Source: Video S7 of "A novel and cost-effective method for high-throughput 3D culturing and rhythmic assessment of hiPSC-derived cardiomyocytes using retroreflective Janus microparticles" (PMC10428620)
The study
The authors culture cardiomyocytes derived from human induced pluripotent stem cells (hiPSC-CMs) as flat monolayers or as 3D spheroids, and test whether light-reflecting microparticles attached to the cell surface can be used to assess beating.

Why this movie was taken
It is the conventional 2D culture (monolayer on Matrigel), shown "after analysis"; the companion Video S6 is the recording before analysis. The probes are retroreflective Janus microparticles: silica beads about 1.5 µm across, half coated with metal and carrying antibodies against the gap junction protein connexin 43. They send white light back towards its source; the signal is reflected light, not fluorescence or calcium. Single greyscale panel, without printed labels, clock or scale bar. Methods state inverted microscopy, 20x objective, 10 frames per second for 1 min, and analysis in Fiji/TrackMate, at about day 8 of culture; the exact processing, playback speed and scale of this file are not given. No drug is mentioned for this movie.

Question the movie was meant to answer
How do the position and brightness of the particle signals on 2D-cultured cells behave over time, if they change at all?

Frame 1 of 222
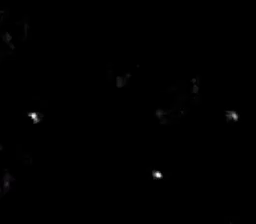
The system is a sheet of human iPSC-derived cardiomyocytes attached to Matrigel, seen mainly through reflective beads bound to its surface. Cardiomyocytes of this kind typically fire spontaneously: each action potential lets calcium in, the sarcoplasmic reticulum releases more, and myosin pulls on actin until calcium is pumped away and the cell relaxes. Connexin 43 channels pass current between neighbours, so a connected sheet can beat together. The beads carry anti-connexin 43 antibodies and should ride on the membrane. A contraction could therefore shift a bead sideways, or tilt it or move it out of focus and so change the light it returns. Adhesion to the substrate probably limits how far cells in a flat layer can shorten, and the movie tests how much motion reaches the beads.

At this moment three compact sites return strong light and are probably single beads or small clusters. The faint, irregular patches are probably not dim beads: in the unprocessed companion recording of the same field they coincide with parts of rounded, granular bodies several times wider than the bead spots, which look like cell bodies or nuclei and were mostly removed with the background. The dark areas therefore do not mean cells are missing, and brightness does not measure connexin 43. One frame cannot show whether the cells are contracted, relaxed or beating at all; it only sets the reference positions and intensities.

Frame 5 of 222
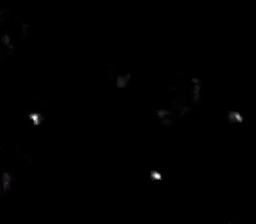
The sheet is deforming, most likely because the cardiomyocytes are in one phase of a beat. The bead site at the far right barely moves at first, then shifts outward over two frames and nearly stops. The left bright site drifts a shorter way in the same general direction, while the lower site moves down and sideways before starting back in the last frame. Faint sites near the right-hand one also shift outward, but those at the upper left move the opposite way. Because the sites differ in direction, distance and timing, drift of the whole dish cannot explain this alone; cells pulling on, or being stretched by, their neighbours could.

The right-hand signal also changes shape and the left one reshapes slightly, probably as their beads tilt or change focus with the membrane. Whether this is shortening or relaxation is still open, and a beat needs a repeated return. Attachment to Matrigel has clearly not abolished movement.

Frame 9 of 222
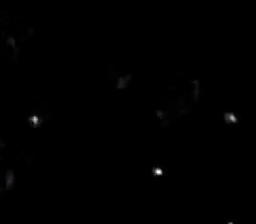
The sheet now appears to shorten and begin to relax, which fits one contraction. Sites at the right, lower centre and left margin are drawn toward the interior while a middle site barely moves, and another site comes in from the lower edge. This convergence favours active shortening by cells in view, with actomyosin pulling against the Matrigel anchorage; cells outside relaxing and letting the patch recoil remain possible. The earlier outward shift runs straight into this inward pull without a pause, so it was more likely a stretch of the patch at the start of the same beat than relaxation.

The right-hand site makes its largest jump inward midway, pauses for a frame, then starts back; the lower site reverses sooner and returns in smaller steps than it came. Slower return suits calcium removal and crossbridge release, and staggered turning points could reflect conduction or uneven mechanical load.

The bright left site fades to a thin streak near peak displacement, then partly recovers in nearly the same place, so its beads probably tilted or defocused rather than detached. Rhythm still requires another cycle.

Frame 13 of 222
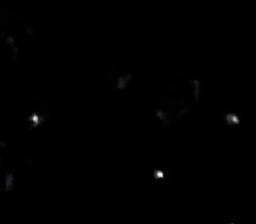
The sheet is relaxing, and the recoil is running down. The right-hand site makes most of its remaining outward return in the first frame, the lower site covers its last stretch more gradually, and both move in shrinking steps until they nearly stop. The upper-left and lower-left sites also back away from the interior, the lower-edge site almost leaves the view, and the middle site stays put. This spreading around a still region is roughly the reverse of the earlier convergence, and strengthens the reading of contraction followed by relaxation over dish drift.

Underneath, calcium is probably being pumped back into the sarcoplasmic reticulum and out of the cells, crossbridges are letting go, and elastic tension in the cells and their attachments is pulling the membrane back. The slowing would follow as that tension is spent.

The left site brightens again near its former place, showing that its dimming was largely reversible and supporting tilt or defocus. A second contraction has not yet appeared.

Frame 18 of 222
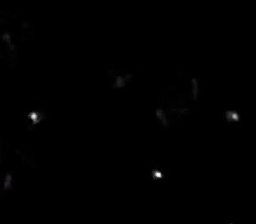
The sheet rests, then is pulled again. Through frame 16 the bead sites hardly move, so the cells have probably finished recoiling and sit in a quiet phase between beats, with cytosolic calcium low and few crossbridges attached. By frame 18 a new displacement begins. The upper-left and left bright sites shift up and outward, the lower, middle and lower-left sites shift sideways the same way, and the right-hand site only moves up.

Sudden onset after rest suits a new activation, but this is not the earlier convergence. The shift is largest at the upper left, so cells beyond that side may have started shortening and be stretching this patch. The sites now stand almost exactly where they stood at frame 1, just before the first outward stretch, which suggests that the sheet has re-entered the start of its cycle about 17 frames later. A small dish or stage shift could add a shared component, though unequal distances and directions argue against that alone.

The right-hand signal dims and the left one changes shape, consistent with slight tilting. Whether inward shortening follows will decide if this is a second beat.

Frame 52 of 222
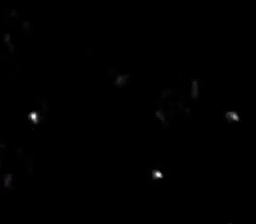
The sheet beats repeatedly: after the shift seen at frame 18 it later runs through a complete cycle and comes back to the same state. Frames 18, 35 and 52 catch the bead sites in nearly the same places, suggesting a period of about 17 frames. Regular spontaneous firing would explain this, although no voltage or calcium signal confirms it and the playback speed leaves the rate uncertain.

In the sampled cycle the right-hand site first moves outward. By frame 41 it and the lower site are pulled inward, then return mostly by frame 46 and rest. The outward phase again follows rest and precedes shortening, so cells that contract earlier or more strongly probably stretch their neighbours first. Similar multiphasic motion is known in hiPSC-cardiomyocyte monolayers on rigid surfaces, where neighbours pull unequally even though their action potentials match (PMC9299844). Recurrence also weakens the stage-shift explanation.

The left signal dims again near peak shortening and recovers, supporting tilt or defocus tied to the beat. Little net displacement remains, so the beads stay attached and the tissue recoils almost fully.

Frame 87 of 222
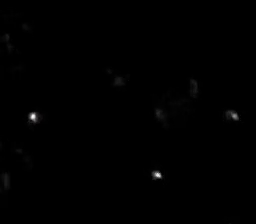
The sheet keeps beating with the same pattern, so its state has hardly changed. Frames 52, 70 and 87 all catch it early in the initial shift, which fits roughly two more cycles at about 17 frames each. If one frame is 0.1 s, that would be near 35 beats per minute, plausible for spontaneously firing hiPSC-CMs, but this file's timing is unconfirmed.

The sampled beat repeats the earlier order. Neighbours probably stretch the patch first: the right-hand site moves outward by frame 72 and stays there at 74, when the lower site is already turning inward. Both are drawn in by 76, recoil almost fully by 79 and rest through 83. This reproducible lag suggests a stable activation path or uneven mechanical load; the beads cannot separate them.

The left signal dims at 76 and recovers by 79, again tied to shortening. Lasting bead loss, progressive dimming and weakening contraction are not evident.

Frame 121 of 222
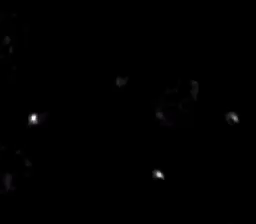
The sheet stays in the same steady beating state, with roughly two more cycles since frame 87. Frame 121 finds it slightly earlier in its cycle: the bead sites have barely left their resting places, whereas at 87 and 104 the initial shift was further along. The period is therefore probably a little over 17 frames, as the 52, 70 and 87 spacing also allows. A small beat-to-beat variation in spontaneous firing could do the same.

The sampled beat keeps its order. The right-hand site is stretched outward by 108 while the lower site has already moved sideways, both are drawn sharply inward by 110, recoil is mostly done by 113, and rest lasts through 119. Activation and contraction are thus compressed into a few frames, and calcium removal and refilling of stores probably continue through the longer quiet phase.

The left signal again dims at 110 and recovers by 113. Beneath the steady rhythm two slow changes are emerging. The right-hand signal at rest is now dimmer than in the first beats, and the left site has crept outward by roughly a third of its excursion in one beat. The beat itself has not weakened, so the beads remain attached and usable as motion reporters, but bead angle or membrane height and the resting shape of the sheet are probably drifting a little.

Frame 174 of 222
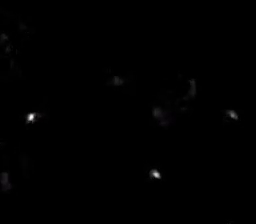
The sheet keeps beating in a stable way: about three more cycles fit since frame 121, and frames 157 and 174 both catch it in the initial shift, again about 17 frames apart. Frame 174 lies a little later in the cycle than 121, which fits a period slightly over 17.

The sampled beat is unchanged in order. The right-hand site is stretched outward by 159 and has begun to fall back by 161, when the lower site has already passed inward of its resting place; both are drawn in at 163, mostly recoil by 165 and rest through 172. The right-hand and lower sites rest at 172 close to where they rested before 121, so most of each contraction is undone and the beads stay attached. The left site and the cell bodies at the upper left settle slightly further out than before, a slow creep that is uneven across the sheet and so is not simple dish drift.

The right-hand signal at rest is also dimmer and less rounded than around 121. A slow change in focus or bead angle is likelier than bead loss or weaker contraction, because the movement persists at full size. The left signal's dimming at 163 still reverses.

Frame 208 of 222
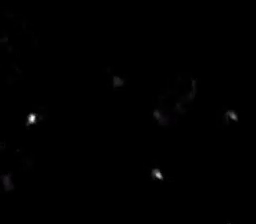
The sheet keeps its beating rhythm for about two more cycles. Frame 208 shows the next shift just starting, slightly earlier in the beat than 174 and 191, which again supports a period a little over 17 frames.

The cells deform in the same order. The lower and right-hand sites are both moving outward at 193 and reach their limits within about a frame of each other, at 194 to 195; the lower one turns first. Both are pulled sharply inward by 197, recoil mostly by 199 and fully by 202 to 204, then rest. Such reproducibility suggests stable pacing, calcium cycling and mechanical coupling, although no marker reports these directly.

The slow optical change continues locally: the right-hand signal stays much dimmer than early in the movie, the lower one is beginning to dim slightly, and the left one remains as bright as before at rest. These differences favour local change in bead angle or membrane height over whole-field defocus. The left signal's dip at 197 reverses. So position varies reliably with each beat, whereas brightness also drifts and is a poorer gauge of contraction.

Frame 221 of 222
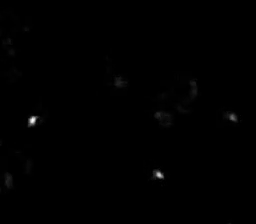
The sheet completes one more beat and ends at rest, with the same order and timing as before. The patch is stretched first: the right-hand site moves outward through 212 while the lower site, already shifted by 210, begins to turn. By 215 both are drawn inward and the lower-edge site is pulled into view, so actomyosin shortening is at or near its peak, about one period after the peak at 197. Recoil is mostly done by 217, and by 219 to 221 the cells lie almost still, probably refilling calcium stores before the next activation.

The left signal dips at 214 to 215 and recovers by 217, again consistent with bead tilt or defocus during shortening. The right-hand signal remains dim. The left site now rests about 3 px outward of its place at frame 13, more than half its excursion in one beat, while the lower site rests almost where it began; the resting sheet has probably deformed slowly on that side.

Over the movie, position therefore reports a regular, largely reversible contraction. Brightness depends on each bead's orientation or focus: it follows the beat strongly at the left site, and only weakly and with different timing at the other two.

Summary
The sheet of hiPSC-cardiomyocytes beats spontaneously and regularly. In such cells, an action potential triggers calcium release, actomyosin shortens the cell, and calcium removal lets it relax; here only the resulting movement is visible, through beads intended to bind connexin 43. The lower bead site shows 13 contraction peaks, from frame 7 to frame 214, or one every 17.3 frames. At 0.1 s per frame this would be about 35 beats per minute, but the file's timing is unconfirmed.

Each beat has the same order. The patch is first displaced and widened, probably stretched by neighbours that contract earlier or more strongly (frames 18, 108, 159, 212). Most of its outer sites are then drawn inward over a few frames (41, 110, 163, 215), recoil more slowly, and rest for about 7 of every 17 frames. Beat size does not decline. Recoil is almost complete in each beat, and Matrigel attachment does not abolish movement. Over the whole movie, however, the left and upper-left parts creep outward by about 3 px, against about 10 px for one beat at the right-hand and lower sites, while the lower site rests almost where it began.

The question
Both position and brightness change. Position is answered clearly: the sites move and return with every beat, in directions and distances that differ between sites. The sequences at 52–70, 104–121 and 208–221 show this, and tracking of the right-hand and lower sites confirms it in all 13 beats.

Brightness is answered only partly. The left site loses about half its light near peak shortening and recovers (76–79, 110–113, 163–165, 215–217). The other two vary by only about a tenth: the right-hand one dims during the outward stretch, the lower one brightens during it and dims slightly at shortening. The right-hand site also fades slowly, by about a quarter in the unprocessed companion recording and more in this processed file, while the left one does not. Brightness therefore mixes contraction with bead angle and focus, and processing exaggerates some changes. The fainter patches are probably parts of cell bodies or nuclei, not beads. The movie alone cannot compare 2D with spheroids or show electrical activity.

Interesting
1. Movement is biphasic: the lower site is displaced the opposite way before each inward pull. Neighbours that contract earlier or more strongly may stretch this patch; multiphasic motion of this kind is known in hiPSC-cardiomyocyte monolayers on rigid surfaces and disappears on soft gels or after detachment (PMC9299844). The repeated pattern is certain; the cause is moderately likely. Imaging calcium or voltage with bead motion, pacing from different sides, and repeating the test on a soft gel would test it.

2. Sites turn at slightly different times: the right-hand site follows the lower one by about half a frame to one frame in every beat. This could reflect uneven contraction strength, stiffness or adhesion, or conduction delay; in other hiPSC-cardiomyocyte sheets the order of contraction need not follow the order of excitation (PMC7511828). I am confident of the lag but not its cause. Faster imaging with voltage dye, a gap junction blocker, and blebbistatin to separate electrical from mechanical timing would help.

3. The right-hand site dims although its movement persists, and the left side of the sheet creeps outward. Slow changes in bead angle, membrane height and resting tension seem likelier than bead loss; connexin 43 internalisation is possible but speculative. Focal stacks, a fluorescent bead label and beads with a control antibody could separate these.

